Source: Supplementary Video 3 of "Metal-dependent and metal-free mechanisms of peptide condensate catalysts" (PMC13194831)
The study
The authors mix two short, oppositely charged, histidine-containing synthetic peptides (R2H and E2H) in buffer so that they separate into dense droplets (condensates) surrounded by a dilute phase. They test how zinc concentration affects the droplets' physical properties and their ability to speed up hydrolysis of an ester. There are no cells.

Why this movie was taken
It is one of a set filming droplets at different zinc concentrations. Here 0.5 mM of each peptide is in 10 mM Tris-HCl, pH 7.5, with 0.67 mM ZnCl2, the highest of the three zinc levels, and 2.8% acetonitrile. The sample sat about 30 min in a Pluronic-coated well before imaging on a confocal microscope (40x objective). No dye is stated for this movie; the grey single-panel view looks like transmitted light, but the paper does not say so. The round objects are condensates. A red arrow was added by the authors and is not explained. Scale bar 5 µm. 29 frames; no clock, and the real frame interval is not given (exported at 15.8 frames per second).

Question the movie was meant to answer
How do the droplets behave over time, alone and when near one another, at this zinc concentration?

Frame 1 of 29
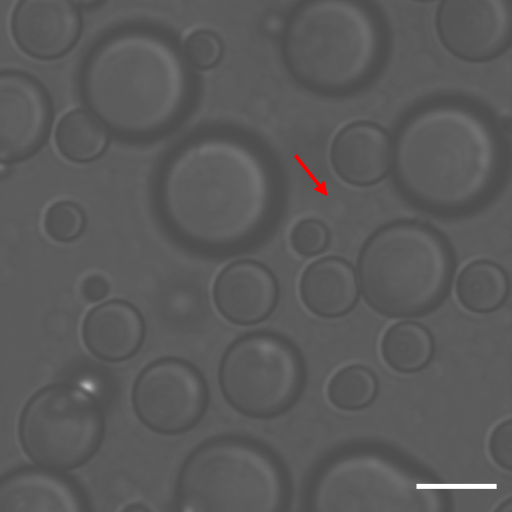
The two peptides, R2H and E2H, have separated from the buffer into peptide-rich condensates surrounded by a dilute phase. Attraction between their opposite charges probably holds the dense phase together, with R and E presumably denoting arginine and glutamate. Zinc can add reversible crosslinks by binding histidine side chains, and in related zinc–histidine chemistry a metal-bound water can attack an ester. The same ion could therefore both build catalytic sites and stiffen the material that holds them. This movie tests the material side: at the highest zinc level, do droplets that meet still flow together, or does the network resist fusion?

After about 30 minutes, the condensates range from roughly 2 to 8 µm across, and nearly all have smooth, circular outlines. Surface tension has therefore had time to round them, which fits a liquid, though a droplet that rounded early and hardened later would look the same. The size range probably reflects earlier fusion, uneven growth, or both. Near the arrow, a small condensate lies close to a medium one, which abuts a larger neighbour without a visible neck. Overlap at different heights could mimic contact, so one frame cannot show whether their interfaces touch or resist merging. No fusion is visible yet.

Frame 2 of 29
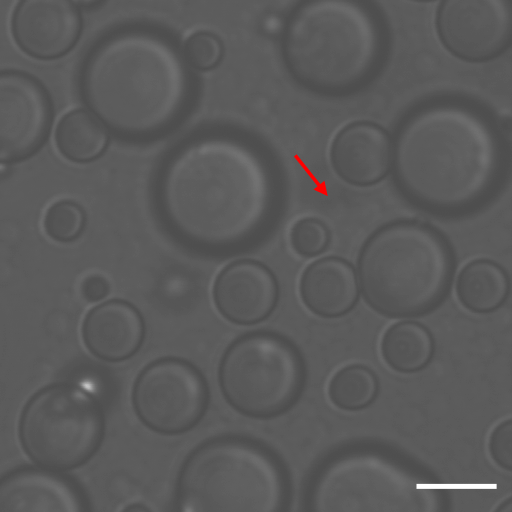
The condensates hold their shapes and sizes over this step, and none fuse. The medium droplet and its larger neighbour near the arrow still meet without a neck, and the small droplet beside them stays separate. One unchanged interval of unknown length cannot tell a resistant interface from droplets separated by a thin layer of dilute phase or lying at different heights.

The one clear movement is in a faint, out-of-focus body beside the large central condensate, which shifts by about 1 µm while the sharply outlined droplets barely move. It is probably a small condensate still suspended in the dilute phase and carried by Brownian motion or slight flow. The others have probably settled near the Pluronic-coated floor, where their size and drag from the nearby surface slow them. New encounters may therefore depend largely on such mobile droplets, so a lack of fusion so far says little about how zinc affects the dense phase.

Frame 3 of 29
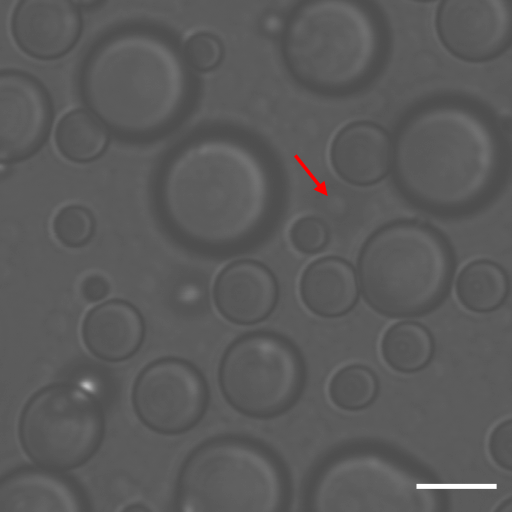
Some in-focus condensates are still mobile. A droplet about 2.5 µm wide, left of the large central condensate, moves roughly 0.7 µm while keeping its round outline, so I put too much weight on settling when I described the sharply outlined droplets as slowed near the floor. The suspended body moves about another 1 µm toward its medium-sized neighbour and looks more compact and brighter, probably because its height changed.

Both move in roughly the same direction, which could suggest weak flow, but a smaller droplet between them stays beside its larger partner. Size alone therefore does not set mobility. That smaller droplet may be held by its partner or by the coated floor, while the others are free to diffuse. Holding without merging would fit a fusion-resistant interface, but floor adhesion would look the same. No droplets fuse, and the group near the arrow is essentially unchanged.

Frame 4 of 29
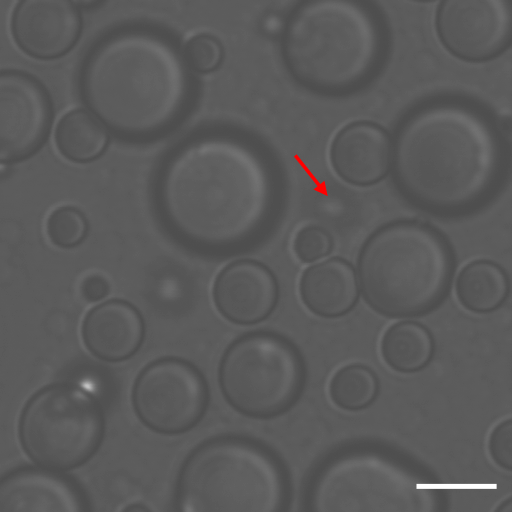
The small condensate near the arrow has met its medium neighbour, the first new encounter in the movie. It moved about 0.6 µm, closing a gap of a few tenths of a micrometre. The facing edges now look slightly flattened along a bright seam, but no neck joins them. That fits the start of a liquid encounter, when a thin film of dilute phase must drain before the dense phases can connect. Real flattening would mean the surfaces still yield, but slight overlap at different heights or merged diffraction fringes could look similar. Whether zinc crosslinks slow merging depends on how long this seam lasts.

Random diffusion probably brought them together. The suspended body by the central condensate and the mobile droplet to its left both reverse direction, while this condensate moves another way, which weakens the steady-flow idea. Another faint body beneath the arrow tip becomes clearer, probably a suspended droplet changing height. No fusion is visible.

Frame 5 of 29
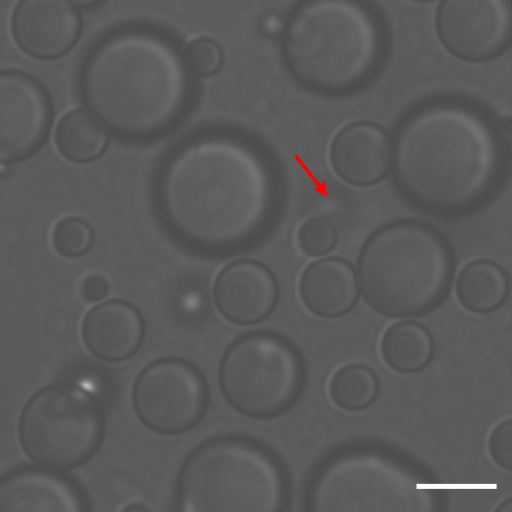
The small condensate near the arrow leaves its medium neighbour without merging, so the encounter was reversible. It moves back about 0.6 µm, a narrow gap of dilute phase reopens, and the facing edges look round again. Had the dense phases connected, surface tension would have pulled them together, so the film between them probably never drained. This weakens my reading of the seam as the start of fusion: the droplets may have briefly pressed together, or only overlapped at different heights. A net surface charge could keep them apart, or a zinc-crosslinked surface could be slow to reconnect. Either way, this escape reports on the interface and contact time, not on how fluid the interior is.

Brownian motion probably still drives these encounters. The mobile droplet to the left of the large central condensate shifts about 0.7 µm, and the suspended body travels about 1.6 µm toward its medium neighbour, while most larger droplets stay put. No fusion is visible.

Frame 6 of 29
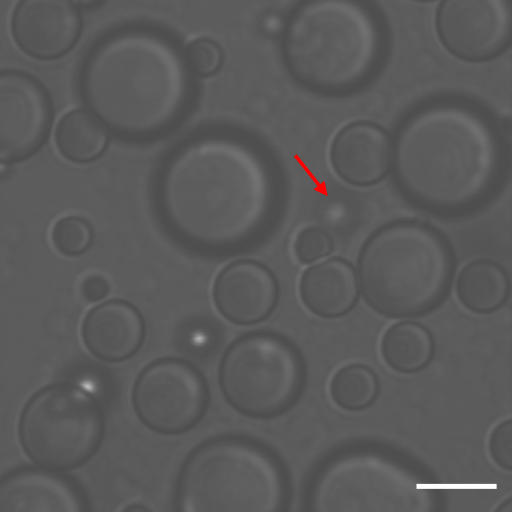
The small condensate near the arrow has returned to its medium neighbour for a second encounter, again without fusing. It moved about 0.6 µm, closing the gap, and both facing edges now look flattened along a seam nearly 2 µm long. Their centres lie slightly closer than the two radii would allow for undeformed spheres at one height. Either the surfaces yield to each other, or the smaller droplet partly overlaps its neighbour at another height, since unequal spheres resting on a floor also overlap slightly in projection. No neck forms, so a film of dilute phase probably still separates them. Repeated contact gives that film another chance to drain, but zinc crosslinking and surface charge remain equally possible barriers.

The suspended body beside the central condensate travels about 2.3 µm, passing its medium neighbour without capture, and sharpens as its height changes. The faint body below the arrow tip also becomes clearer, making it another potential partner for the small condensate.

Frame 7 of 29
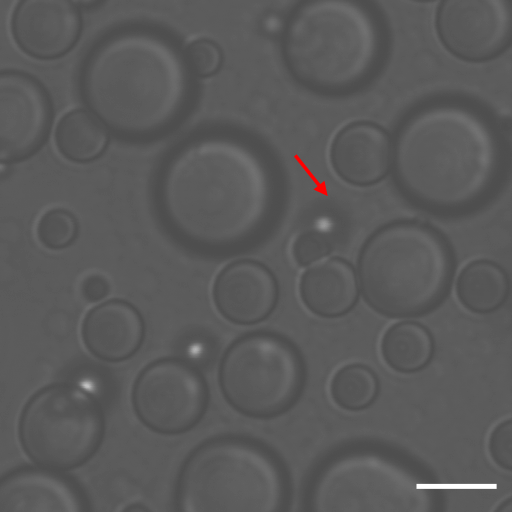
The small condensate near the arrow stays with its medium neighbour instead of escaping as it did after the first encounter, but the two still do not fuse. It shifts about 0.2 µm, bringing their centres slightly closer, and the straight seam between them persists without a neck. Surfaces pressed more firmly together would look this way, but so would the smaller droplet sliding further under or over its partner. If they are touching, the film of dilute phase has outlasted at least one full interval.

The suspended body below the arrow tip moves about 1.1 µm to the small condensate's upper edge and becomes brighter and more compact. It is probably a small droplet acting as a lens, its height having changed. It obscures part of that edge, and the two may only overlap in projection, so this is an approach, not demonstrated contact.

Elsewhere, the mobile droplet left of the large central condensate moves about 1 µm and the other suspended body about 0.7 µm, in different directions, which favours diffusion over flow.

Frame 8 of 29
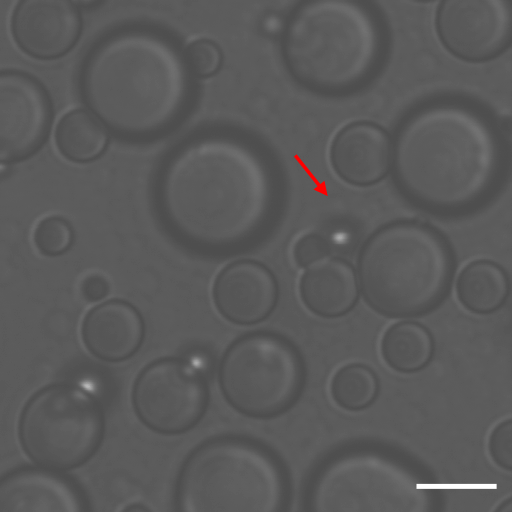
The small condensate near the arrow may be starting to merge with its medium neighbour. Its centre moves about 0.2 µm closer, and the sharp dark rim that bounded its side of the seam has gone, leaving a broader, weaker seam. If the film of dilute phase has just broken, the dense phases now touch directly after only about one interval of steady contact. Notches remain on both sides, so no wide neck exists yet. Light bent by the bright droplet beside them could also blur the seam, and the small droplet could be sliding over its partner, so this is only a first sign.

That bright suspended droplet slips around the small condensate without joining it. It moves about 1.3 µm toward the space between that condensate and the large one.

The other suspended droplet moves about 0.8 µm to the rim of its medium neighbour, where a fainter spot appears just inside the outline, probably its light bent by the condensate rather than material entering. A nearly motionless pair at lower left looks much the same, so small droplets may be able to stick to larger surfaces without being absorbed. Whether this one stays will test that.

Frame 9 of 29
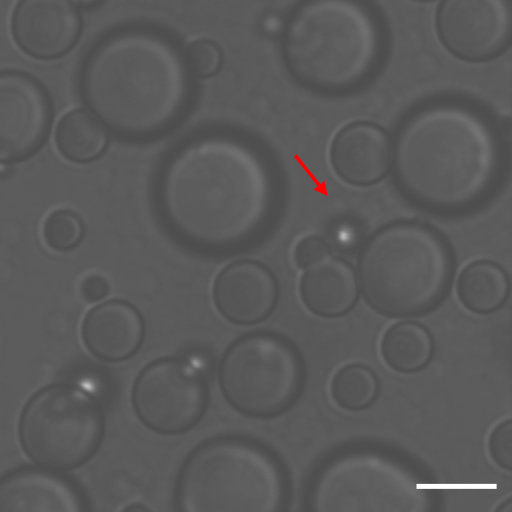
The small condensate near the arrow is probably continuing to merge with its medium neighbour. The seam weakens again while the two centres draw nearly 0.1 µm closer, as a widening bridge between the dense phases would do. The notches are still deep, so only the early part of the neck could have opened, and sliding at a different height is not excluded.

The suspended droplet that reached the rim of the medium condensate stays there, shifting by less than about 0.1 µm after steps of 0.7 to 2.3 µm earlier. A free droplet this small would probably have moved farther, so it now looks captured. Its outer bright spot has dimmed by about a quarter while the inner one brightens slightly, whereas the lower-left pair stays steady. A small change in height, or a first opening of the contact, could do this.

Near the arrow, the bright suspended droplet moves only about 0.3 µm, away from the small condensate and toward the large one. Nearby surfaces may be slowing its diffusion, but a clear gap remains. The isolated droplet left of the large central condensate still moves about 0.7 µm, so mobility persists where no partner is near.

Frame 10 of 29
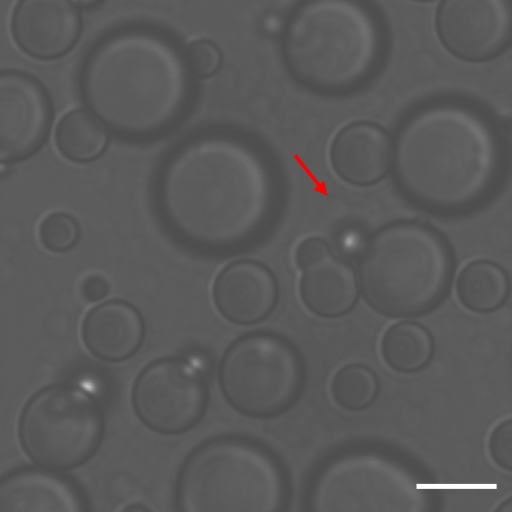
The small condensate and its medium neighbour near the arrow have very probably begun to fuse. The outline on the side facing the large condensate now runs continuously from one droplet to the other, the seam fades further, and the centres move another 0.1–0.2 µm closer. With the film of dilute phase ruptured, surface tension is widening a bridge between the dense phases. Their centres are about 2.2 µm apart, whereas undeformed spheres of these sizes resting on a floor would be about 2.75 µm apart, so that simple overlap does not explain the pair. The small droplet could still be riding over its partner, and a notch and faint seam remain. If it is fusion, the interface was a temporary barrier, and any zinc-crosslinked material can still flow.

The bright suspended droplet drifts about 0.5 µm to the large condensate's rim without visibly merging. The droplet at the medium condensate's rim stays for a second interval. Its outer spot dims again as its inner spot brightens, so its contact or height is changing, though the condensate's outline there has not moved.

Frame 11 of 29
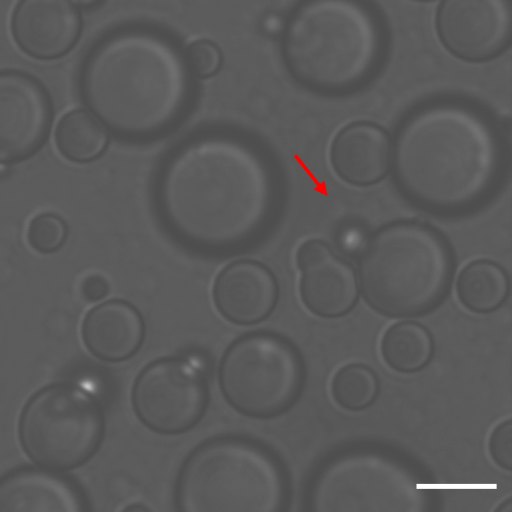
The small condensate and its medium neighbour near the arrow are most likely fusing, and this interval strengthens that reading. The pair now shares an almost continuous outline on the side facing the large condensate, and little of the medium droplet's old edge crosses the join, whereas simple overlap should leave both edges visible. The small lobe also draws in by roughly 0.15 µm, as expected if surface tension is widening the bridge. A notch persists on the opposite side, so the neck is probably opening unevenly, perhaps because first contact was off-centre or the small lobe sits higher.

The dense phase can therefore probably flow at this zinc level, but it takes several intervals to relax. Viscosity, zinc crosslinks or floor drag could slow it, and without a frame interval I cannot give a rate.

The droplet at the medium condensate's rim keeps its place but may no longer be a separate sphere. Its outer spot has dimmed to about half its first brightness, and its far edge draws in by about 0.1 µm for the first time. That could be slow entry or a small change in height. The isolated left-hand droplet moves about 0.8 µm.

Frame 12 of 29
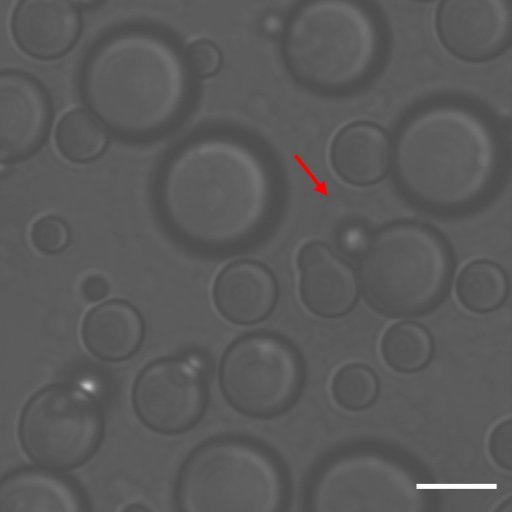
The small condensate and its medium neighbour are now one continuous body, which makes fusion by far the best reading. The seam between them is nearly gone, the neck has widened into a pear shape, and the remaining notch is shallower. Two droplets merely overlapping at different heights would keep their separate outlines. The neck fills while the pair shortens by only 0.1–0.2 µm, as expected for a liquid: surface tension pulls hardest where the outline curves inward, drawing peptide-rich material there before the whole body rounds. Zinc crosslinks, if present, must therefore rearrange quickly enough to permit flow, although full rounding is still needed to exclude a gel that stalls partway.

The droplet at the other medium condensate's rim may be following. Its outer spot has faded until the inner one is as bright, a steady trend since it arrived, while the lower-left pair keeps its bright spot. The merging pair near the arrow still shows a boundary against its large neighbour. Apparent contact alone therefore does not ensure fusion; a surviving film or a height difference could explain that boundary.

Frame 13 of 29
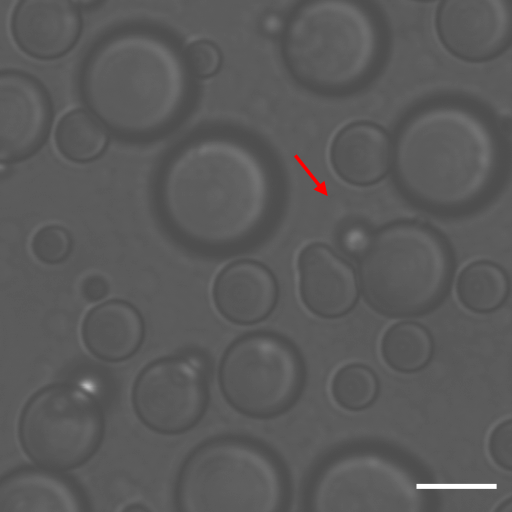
The fused body near the arrow keeps relaxing as a liquid, so the gel-like stall I raised has not appeared. Its notch on the side away from the large condensate has almost filled, the opposite flank is straighter, and the narrow end has drawn in by about 0.15 µm while the broad end stays put. A tightly curved lobe has higher internal pressure than a broad one, so surface tension probably pushes peptide-rich material from the small end into the larger. Any zinc–histidine crosslinks must be breaking and reforming fast enough to allow this. The body is still egg-shaped, so rounding spans several intervals, slowed by viscosity, floor drag, or both.

The droplet at the other medium condensate's rim has probably begun to merge as well. Its outer spot halves again, the inner one spreads along the rim, and its far edge moves in by about 0.1 µm. A change in height would dim the spot too, but would not by itself explain the edge drawing in. The body near the arrow keeps a distinct boundary with its large neighbour, and the isolated left-hand droplet diffuses another 0.6 µm.

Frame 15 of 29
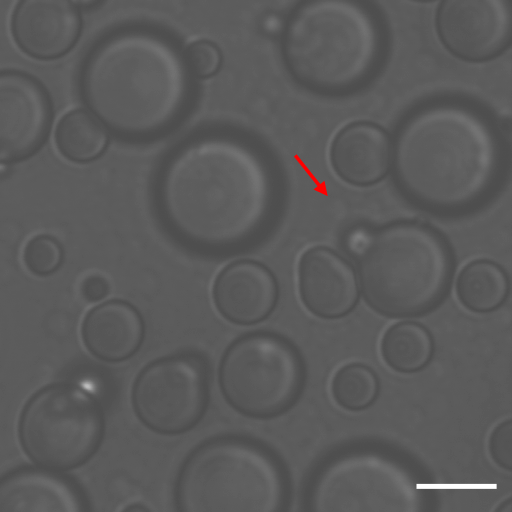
The droplet at the medium condensate's rim, at lower left, is fusing into it, the second merger in the movie. Its outer spot disappears, the inner one stretches into a streak, and its outline becomes a low, blurred shoulder continuous with the rim, with the far edge drawing in by about 0.2 µm over two intervals. The spot had been fading ever since it reached the rim, so I cannot separate a true wait at an intact film from a slow opening that began almost at once. Peptide-rich material spreading into the larger body explains the fading and the moving edge together better than a change in height does. The neighbouring lower-left pair keeps a steady bright spot and stays unmerged, so contacts that look alike do not all open.

The fused body near the arrow continues to flow. Its narrow end draws in another 0.2–0.3 µm over two intervals, and its flanks no longer curve inward, leaving a blunt egg. Its boundary with the large neighbour persists. The suspended droplet on the large condensate's rim edges inward by about 0.1 µm per interval, always toward that condensate. The left-hand droplet moves about 0.9 µm, then 0.7 µm partly back, as diffusion would.

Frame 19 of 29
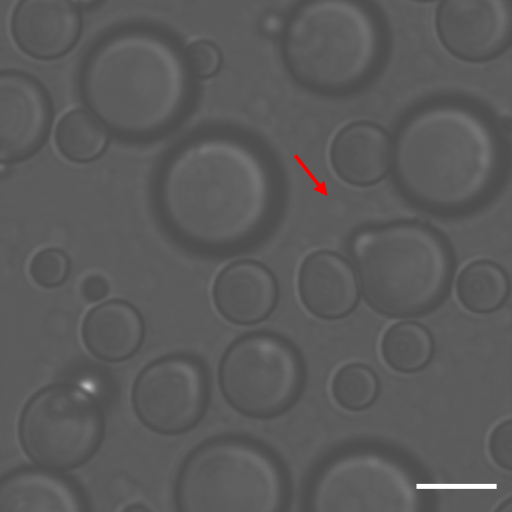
The suspended droplet held against the large condensate near the arrow fuses with it, the third merger in the movie. The notch between them fills, the droplet's own outline disappears, and by the end only a shoulder remains on a continuous rim. The bright spot probably persists because this curved shoulder still bends light. No sharp moment of rupture is visible: since arriving, the droplet has crept inward by about 0.1 µm per interval, and the dark rim between it and the condensate has faded gradually. The film may have drained first, or a neck may have been opening slowly for several intervals.

Flow is slow after that. The lower-left body's blurred shoulder becomes a smooth, blunt corner, strengthening the fusion reading there, yet it is still not round. The first fused body draws in about another 0.25 µm and is now oval, about 10% longer than wide, but keeps its boundary with the large condensate. Surface tension is still reshaping all three, so any zinc crosslinks must be rearranging. The bright lower-left pair remains unmerged.

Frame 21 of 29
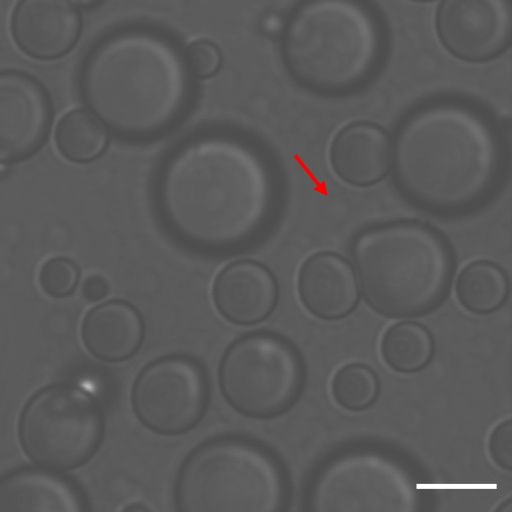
The third merger keeps relaxing, so the dense phase on the large condensate's rim is still flowing. The dip beside the shoulder has levelled into a nearly straight rim, the corner is blunter and draws in by about 0.2–0.3 µm, and its bright spot fades to a diffuse crescent. That fits the earlier guess that the spot was light bent by a sharply curved surface. Surface tension probably levels this small, sharp feature first. The two older merged bodies change less, with the oval near the arrow shortening by only about 0.1 µm. Their remaining curvature differences are gentler and drive flow more weakly, so slow late rounding need not mean the zinc-containing network is hardening.

The mobile left-hand droplet diffuses about 0.6 µm toward the small droplet beside its medium partner, then only about 0.2 µm. A gap of a few tenths of a micrometre remains, so this is an approach, not capture. Drag from nearby surfaces, weak attraction or a chance small step could explain the slowing. The bright lower-left pair and the oval's boundary with the large condensate persist.

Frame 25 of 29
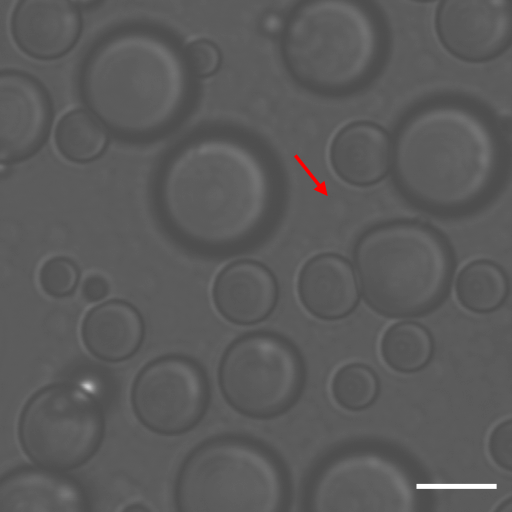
The large condensate near the arrow has absorbed most of its third-merger shoulder, so the dense phase keeps relaxing rather than setting partway. Over four intervals the blunt corner retreats by roughly 0.3 µm, the straight rim bows outward and the bright crescent fades, leaving a low bulge on a nearly circular outline. Any zinc crosslinks must therefore rearrange within the movie's span. The lower-left merged body also loses most of its corner. The first fused body keeps rounding too: its narrow end draws in about 0.1 µm and it goes from about 7% to 3% longer than wide. Its remaining shape difference more than halves, as expected for a liquid whose flow weakens as curvature evens out. It keeps its boundary with the large condensate.

The mobile left-hand droplet has stopped, shifting less than about 0.1 µm per interval after frequent steps of 0.6–1 µm. That makes my chance-small-step explanation unlikely: it is probably held beside its small neighbour or stuck to the floor, still unfused. Faint spots shift within the outlines of two condensates at the field's edge, probably suspended droplets passing above or below, though internal pockets are possible.

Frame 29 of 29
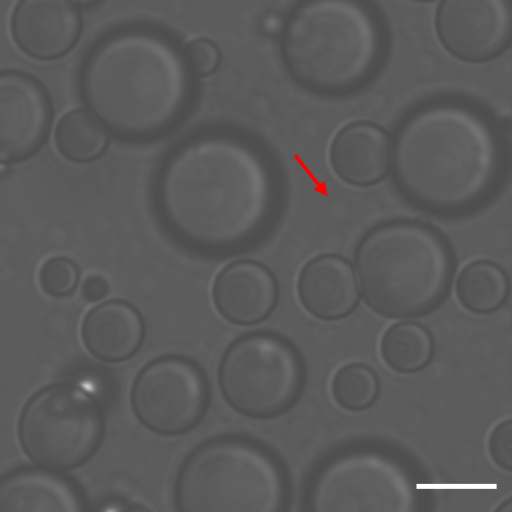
The condensates end the movie as liquid droplets that have almost finished relaxing, with no further fusion over these four intervals. The first fused body is now essentially circular, within about 1%, so it did not stall as a gel would. The large condensate's bulge draws in by another 0.15 µm and the lower-left body changes by about 0.1 µm, leaving both nearly round. All three have larger outlines than before their mergers, by about 7–16% in area, while unmerged neighbours stay within 2%. The first body's final diameter, about 3.9 µm, is close to that expected from adding the two original volumes. The small droplets were therefore absorbed, not merely hidden above or below.

The faint spot inside the lower-left edge condensate leaves its outline as a bright, compact body, travels about 2 µm and then 1.7 µm through the dilute phase, and slows near a small condensate. It was therefore most likely a suspended droplet passing above or below, not an internal pocket. The spot in the other edge condensate is gone, which fits a droplet passing out of view.

The left-hand droplet stays put and the bright pair remains unmerged. The first fused body and the large condensate still show two edges, now enclosing a thin lens, as unequal spheres resting on a floor would if they overlap only in projection. At this zinc level the dense phase can flow, while surviving films or height differences probably keep some neighbours apart. Zinc's own contribution requires comparison with other zinc levels.

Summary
Oppositely charged peptides form dense condensates in a dilute phase. Surface tension rounds them, while zinc–histidine bonds may crosslink them. Times are frame numbers because the real interval is unknown. Small droplets diffuse and supply new encounters, while most larger ones stay put. Near the arrow, a small condensate met its medium neighbour at frame 4, left at 5, returned at 6 and probably began fusing at 8; a continuous outline shows it clearly by 10. The seam was almost gone by 12, and the joined body passed from pear to egg (15) to oval (19) to circular (29). A suspended droplet reached the lower-left medium condensate at frame 8, faded steadily into it and was a shoulder by 15. Another reached the large condensate near the arrow at 10, crept inward and had merged by 19. These two bodies were nearly round by 29. All three gained area (7–16%) while measured unmerged condensates stayed within 2%. So fusion follows contact, with or without a wait, and then slow flow driven by surface tension takes many frames. Other close pairs never merged.

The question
The movie answers this well for shape and partly for rate. Alone, condensates keep their size and round shape; small ones diffuse and large ones barely move. Near one another, they can separate (frames 4–5), fuse (6–12, 8–15, 10–19), or stay apart throughout, like the bright lower-left pair. Relaxation to a near-circle shows that the dense phase flows at 0.67 mM zinc, although a viscoelastic liquid would also do this. In the paper's lower-zinc movies, rounding takes fewer frames: one interval for a pair at 0.20 mM and about four for two pairs at 0.33 mM, against nearly twenty here. Comparing bodies 3.5–3.9 µm wide, the excess elongation decays about four times more slowly per frame here than at 0.33 mM. Small droplets take similar steps per frame in those two movies (about 0.5–0.6 µm), so their intervals are probably similar and higher zinc probably slows flow. This rests on a few events and on intervals that are not given, so it yields neither a viscosity nor a fusion speed.

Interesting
1. Closeness does not ensure fusion. The boundary between the first fused body and the large condensate lasts to frame 29. Such pairs are not special to high zinc: abutting pairs stay unmerged for 21 frames at 0.20 mM and for all 19 at 0.33 mM. Surface charge or adsorbed Pluronic could stabilise a film, or the outlines may overlap only in projection. The persistence is certain; its cause is not. Test with z-stacks, zeta potential, salt or EDTA, and uncoated wells.

2. Unmerged condensates show no obvious growth or shrinkage, even the smallest beside larger ones. Growth here is therefore probably by fusion rather than Ostwald ripening, in which small droplets dissolve and feed large ones. I am moderately sure for this short span. Test by tracking sizes for hours at each zinc level.

3. The mobile left-hand droplet stops a few tenths of a micrometre from its small neighbour (frames 21–29). Weak attraction balanced by repulsion could hold it, or it may be stuck to the floor. My confidence is low. Test by pulling similar droplets with optical tweezers, near and away from partners.

